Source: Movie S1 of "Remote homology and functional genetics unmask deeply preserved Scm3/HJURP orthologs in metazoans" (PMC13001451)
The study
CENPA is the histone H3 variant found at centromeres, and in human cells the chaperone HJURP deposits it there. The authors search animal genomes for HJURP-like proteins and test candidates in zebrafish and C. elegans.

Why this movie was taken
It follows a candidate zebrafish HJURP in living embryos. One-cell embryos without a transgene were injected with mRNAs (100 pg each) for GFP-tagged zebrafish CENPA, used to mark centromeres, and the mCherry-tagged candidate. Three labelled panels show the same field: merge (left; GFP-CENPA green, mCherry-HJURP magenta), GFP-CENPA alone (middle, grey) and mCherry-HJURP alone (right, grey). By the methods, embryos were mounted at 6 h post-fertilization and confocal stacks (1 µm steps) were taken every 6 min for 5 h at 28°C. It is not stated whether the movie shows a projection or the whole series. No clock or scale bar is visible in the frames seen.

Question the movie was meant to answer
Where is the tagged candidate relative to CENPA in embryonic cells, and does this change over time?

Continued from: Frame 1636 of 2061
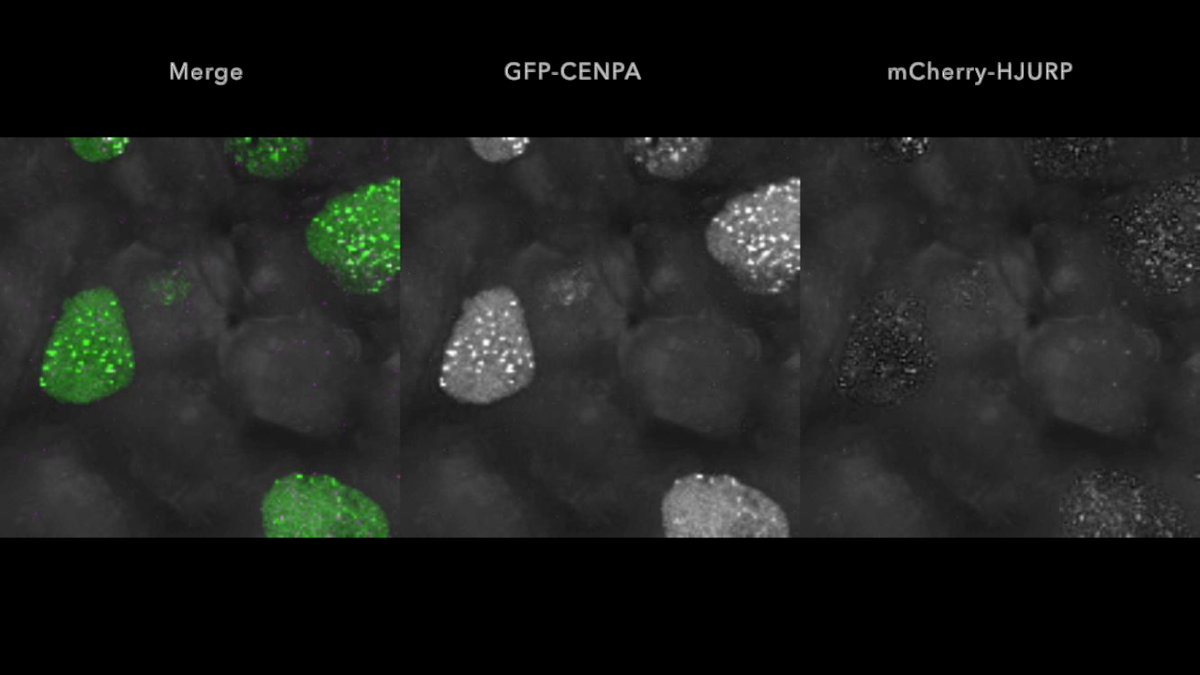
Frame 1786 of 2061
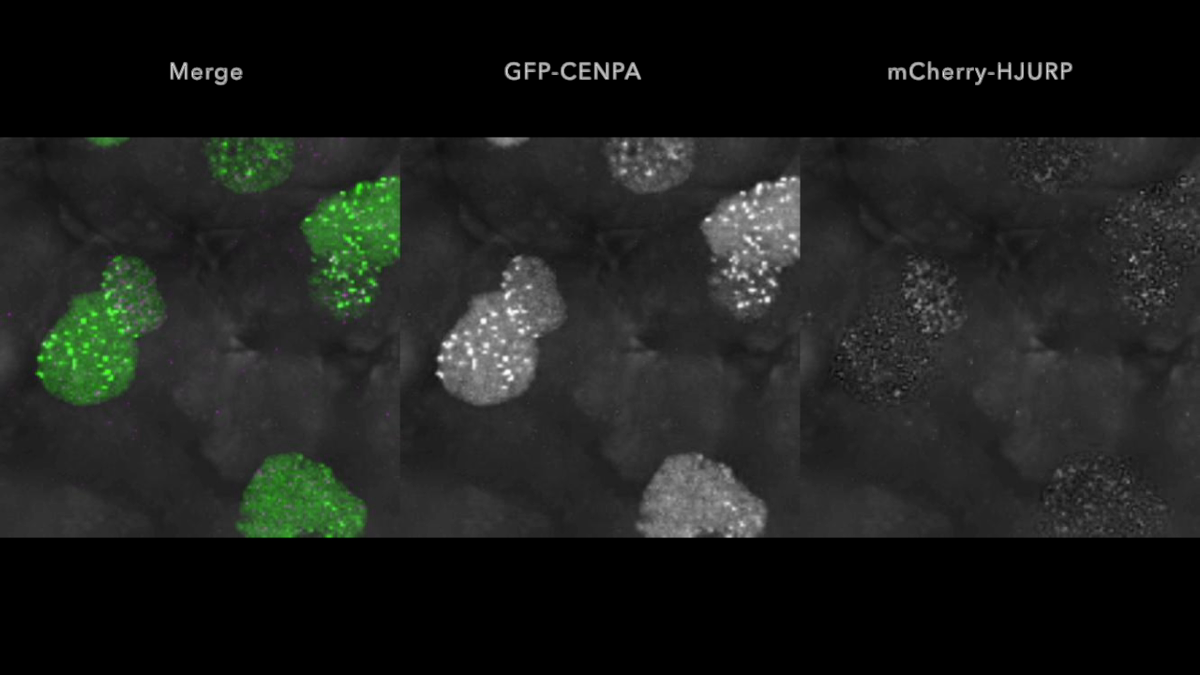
Almost every nucleus in view now holds CENPA at its centromeres with HJURP dispersed or barely detectable, the state reached after release, and no cell visibly starts a new loading phase. Beside the lower daughter, a faint CENPA patch grows into a full nucleus that comes to overlap it. HJURP is granular there and CENPA foci are modest, so this is probably a later-interphase nucleus moving into the imaged depth, not one re-forming after mitosis.

The nucleus that crossed the upper daughter now separates from its lower side, with bright CENPA foci on a weaker diffuse background. HJURP on these foci has dropped to about a third of its earlier level while CENPA remains. This nucleus has therefore probably gone from loading to release, although its path through the overlap leaves some doubt.

The rounded cell flattens and its outline softens, consistent with leaving mitosis, but no daughter nuclei appear to test HJURP loading. The top-edge nucleus that still shared foci moves out of view before any release can be seen.

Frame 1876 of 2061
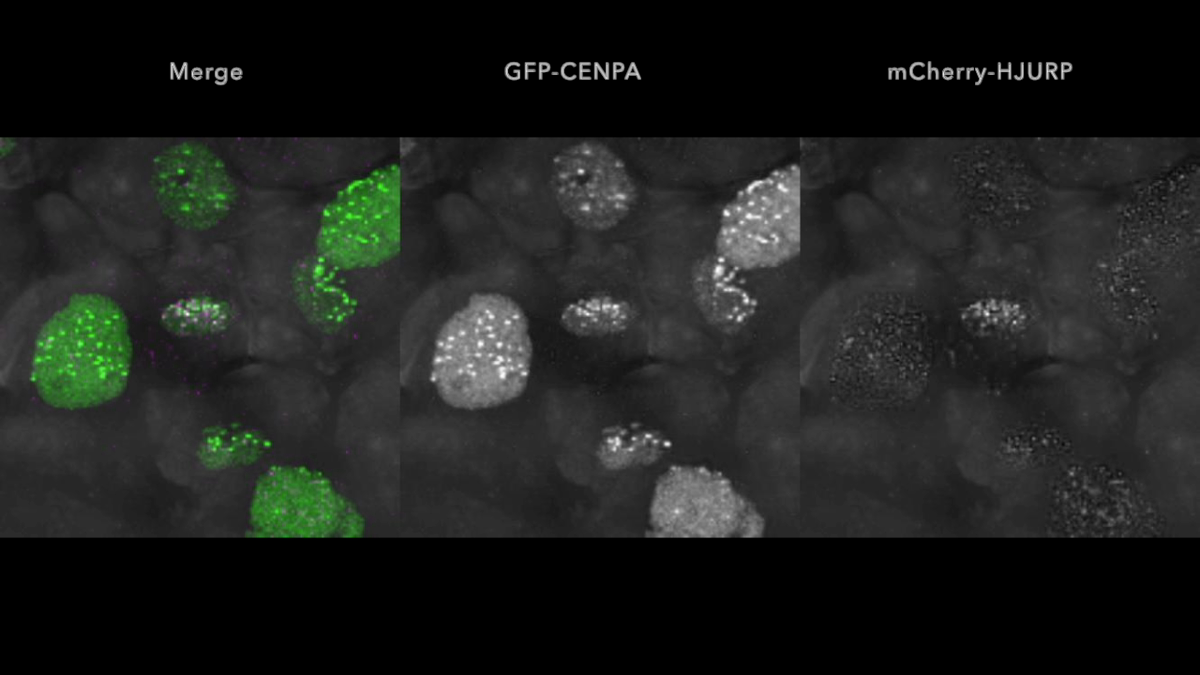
HJURP gathers on centromeres once more, this time in a cell between the two original daughters, so loading-competent cells still arise late in the movie. There, a thin, faint CENPA band with only weak HJURP is followed by a small oval nucleus whose many CENPA foci carry HJURP. This repeats the mitotic-exit pattern, though the band may instead have been the edge of a young nucleus rising into view.

A second compact group of CENPA foci appears next to the lower-right nucleus, with some diffuse CENPA around it but little HJURP enrichment. The two groups flank the earlier rounded cell and could be its daughters, but no split is visible, and sisters in the earlier divisions gained HJURP together, so this is doubtful.

The lower daughter keeps bright CENPA foci with HJURP barely above its surroundings as its overlapping neighbour disappears. In the nucleus beside the upper daughter, CENPA foci draw into an arc without HJURP enrichment, perhaps through rotation or early condensation. The top nucleus, now fully in view, shows a round CENPA-free gap, probably a nucleolus.

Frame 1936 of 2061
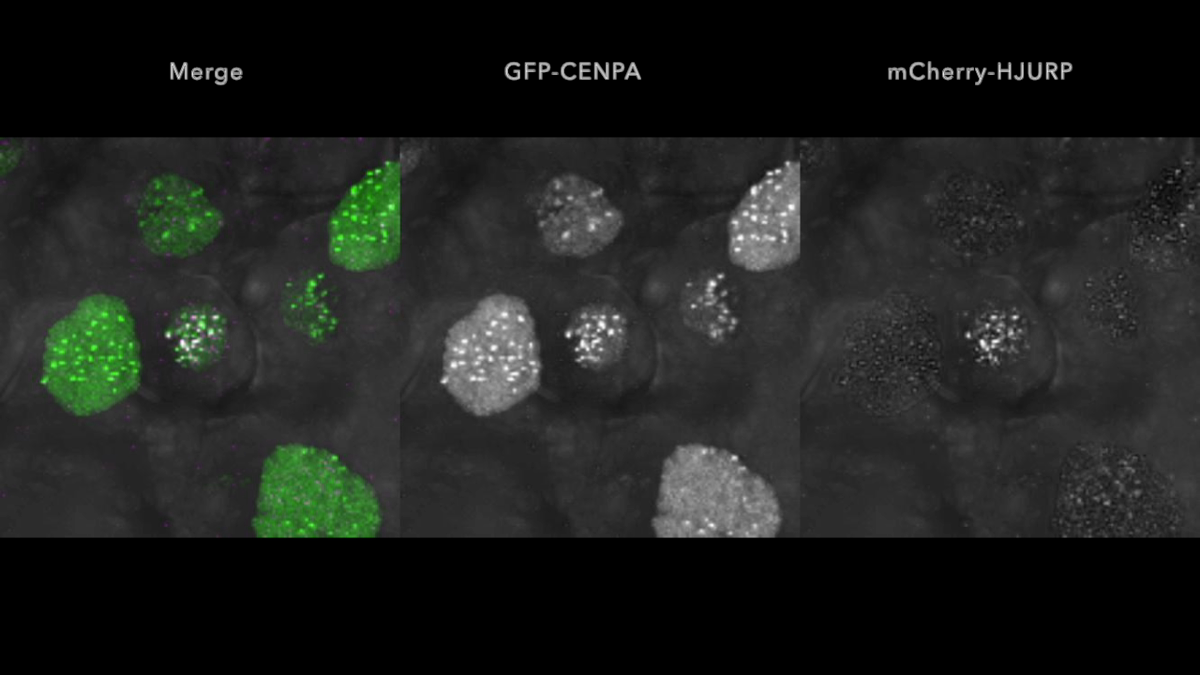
HJURP stays on the centromeres of the newest nucleus, between the two original daughters, as that nucleus matures, so its binding again outlasts nuclear re-formation. Only two new time points are shown, about 12 min. The small oval nucleus becomes rounder and its cross-section grows by nearly half while diffuse CENPA stays about as concentrated, so it probably imports free CENPA as it expands. HJURP still overlaps most foci. The foci come to lie toward one side, as in the first daughters' Rabl-like arrangement, although rotation could contribute. This fits early G1 better than an older nucleus drifting into view.

Beside the upper daughter, the CENPA arc loosens and dims without forming a plate, and diffuse CENPA remains around it. Rotation or partial loss from view is therefore more likely than the early condensation I considered.

The compact group near the lower-right nucleus thins and disappears, probably in depth, so whether it was a sister remains unresolved. The older nuclei show almost no HJURP above their surroundings, and both original daughters retain bright CENPA foci.

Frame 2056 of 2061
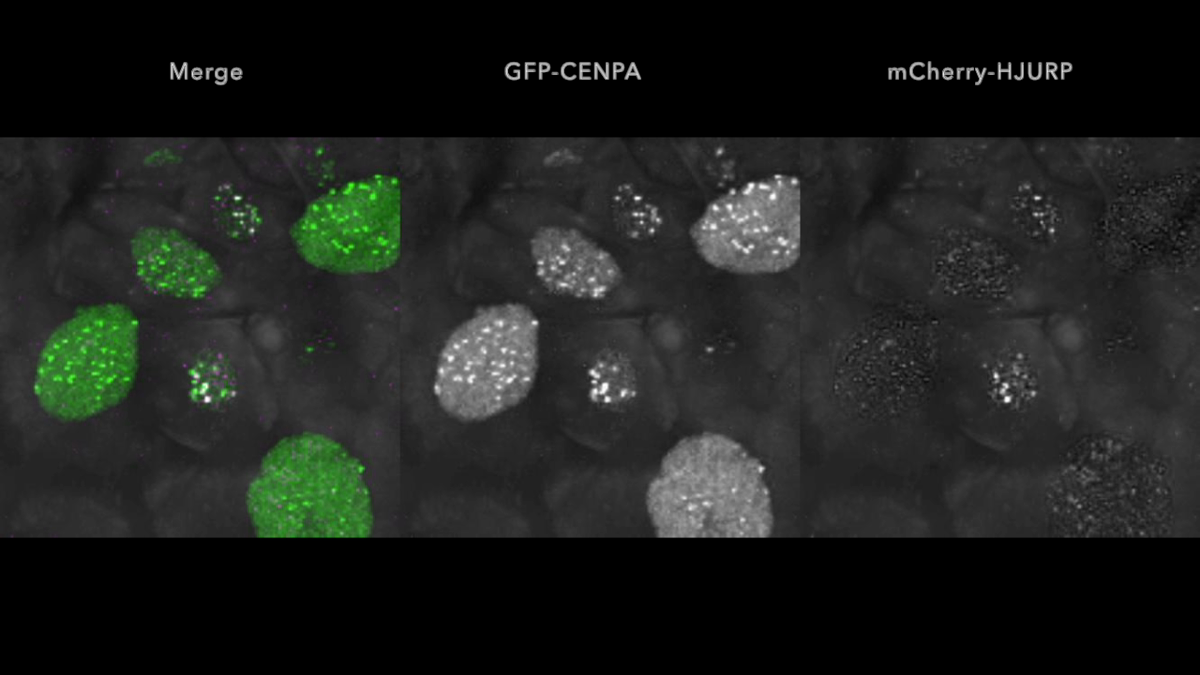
HJURP remains on the centromeres of the newest nucleus to the end of the movie, four more time points or about 24 min, so this cell's release is never seen. HJURP enrichment slips only slightly while CENPA enrichment rises a little. Its CENPA foci gather on one side, where HJURP is strongest, while some others become CENPA-dominated. That could be the start of uneven release, or a tilted, partial view of a Rabl-like nucleus.

Between the top nucleus and the upper daughter, a few CENPA foci grow into a rounded group sharing HJURP, with little diffuse CENPA. This is probably another early-G1 nucleus rising into view, since no division precedes it. The nucleus beside the upper daughter dwindles to a few foci without forming a plate, which favours loss from view over mitosis.

The older nuclei hold CENPA foci with almost no HJURP signal left above their surroundings, whereas the young nuclei still concentrate it. Overall, the candidate joins centromeres around mitotic exit and later leaves while CENPA stays, as expected of an HJURP-like chaperone, though co-localisation of overexpressed proteins cannot prove deposition.

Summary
Times use the stated 6-min interval. The movie shows 70 time points, each held for about 30 frames. That makes roughly 6.9 h, longer than the stated 5 h; if it really spans 5 h, times shrink to about 0.7 of those given.

HJURP's position in these gastrula cells follows the cell cycle, while CENPA remains at centromeres. At the start, a mitotic cell has compact CENPA foci without HJURP enrichment. It divides, and at about 30 min, one time point after the last anaphase image, both daughters have HJURP on most centromeres. HJURP peaks at about 50 to 80 min, halves by roughly 120 to 140 min in both daughters and is at about a fifth of its peak by 185 min, while CENPA enrichment changes little. 

A second cell loses its nucleus with dispersed HJURP at about 130 min, splits its CENPA into two sets at about 155 min, and both sets gain HJURP within 12 min. One of these daughters then releases HJURP by about 235 min, so its lineage probably shows a whole cycle. A third cell loads at about 200 min, and another nucleus loads at about 250 min and probably releases by 360 min as it passes the upper daughter. A last one gains HJURP at about 380 min and keeps it to the end. The original daughters retain bright CENPA and show no second loading. This resembles human HJURP, which loads CENPA in late telophase and early G1 (PMC6731319).

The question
The movie answers clearly that the candidate co-localises with CENPA only part of the time. HJURP is not enriched on mitotic CENPA foci (frame 1), joins them at mitotic exit (by frame 261), stays through early interphase (to 531) and leaves while CENPA remains (771, 1186). Neighbouring nuclei in different states at the same time, as in frames 771, 1186 and 2056, argue against bleaching as the sole cause.

The exact stages are answered only partly: no DNA, S-phase or G1 marker is used. The first lineage shows loading and release best; the second lineage repeats both, and the crossing nucleus probably does. Both proteins are tagged and made from injected mRNA, and the movie does not show that HJURP deposits CENPA.

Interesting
1. The lower-right nucleus keeps abundant diffuse CENPA but only modest foci, is never seen to divide and never concentrates HJURP on those foci. Diffuse CENPA also accumulates in the original daughters after HJURP has left, without further brightening of their foci. Perhaps free CENPA alone cannot load without passage through mitosis. Confidence is low, because the nucleus's earlier history is unknown. Blocking mitotic entry and measuring new, photoconverted CENPA at centromeres would test this.

2. The original daughters do not divide for about 64 time points (over 6 h, or about 4.6 h if the movie spans 5 h), while other cells nearby do. They may belong to a slower-cycling population, perhaps the enveloping layer. I am fairly confident of the long interphase, but not of the identity. A layer marker with a PCNA or FUCCI reporter would test it.

3. HJURP is lost from older nuclei rather than just redistributed: after it leaves the centromeres the dispersed signal does not rise, and late in the movie the average is hardly above the surroundings. It could be degraded, exported, bleached or no longer made as the mRNA decays. The lower-right nucleus, which shows no division, loses most of its HJURP too, so a general decline contributes; yet newly divided cells still concentrate HJURP late on. Confidence is high for the decline and low for the cause. Photoconvertible HJURP, proteasome inhibition and FRAP could separate these.

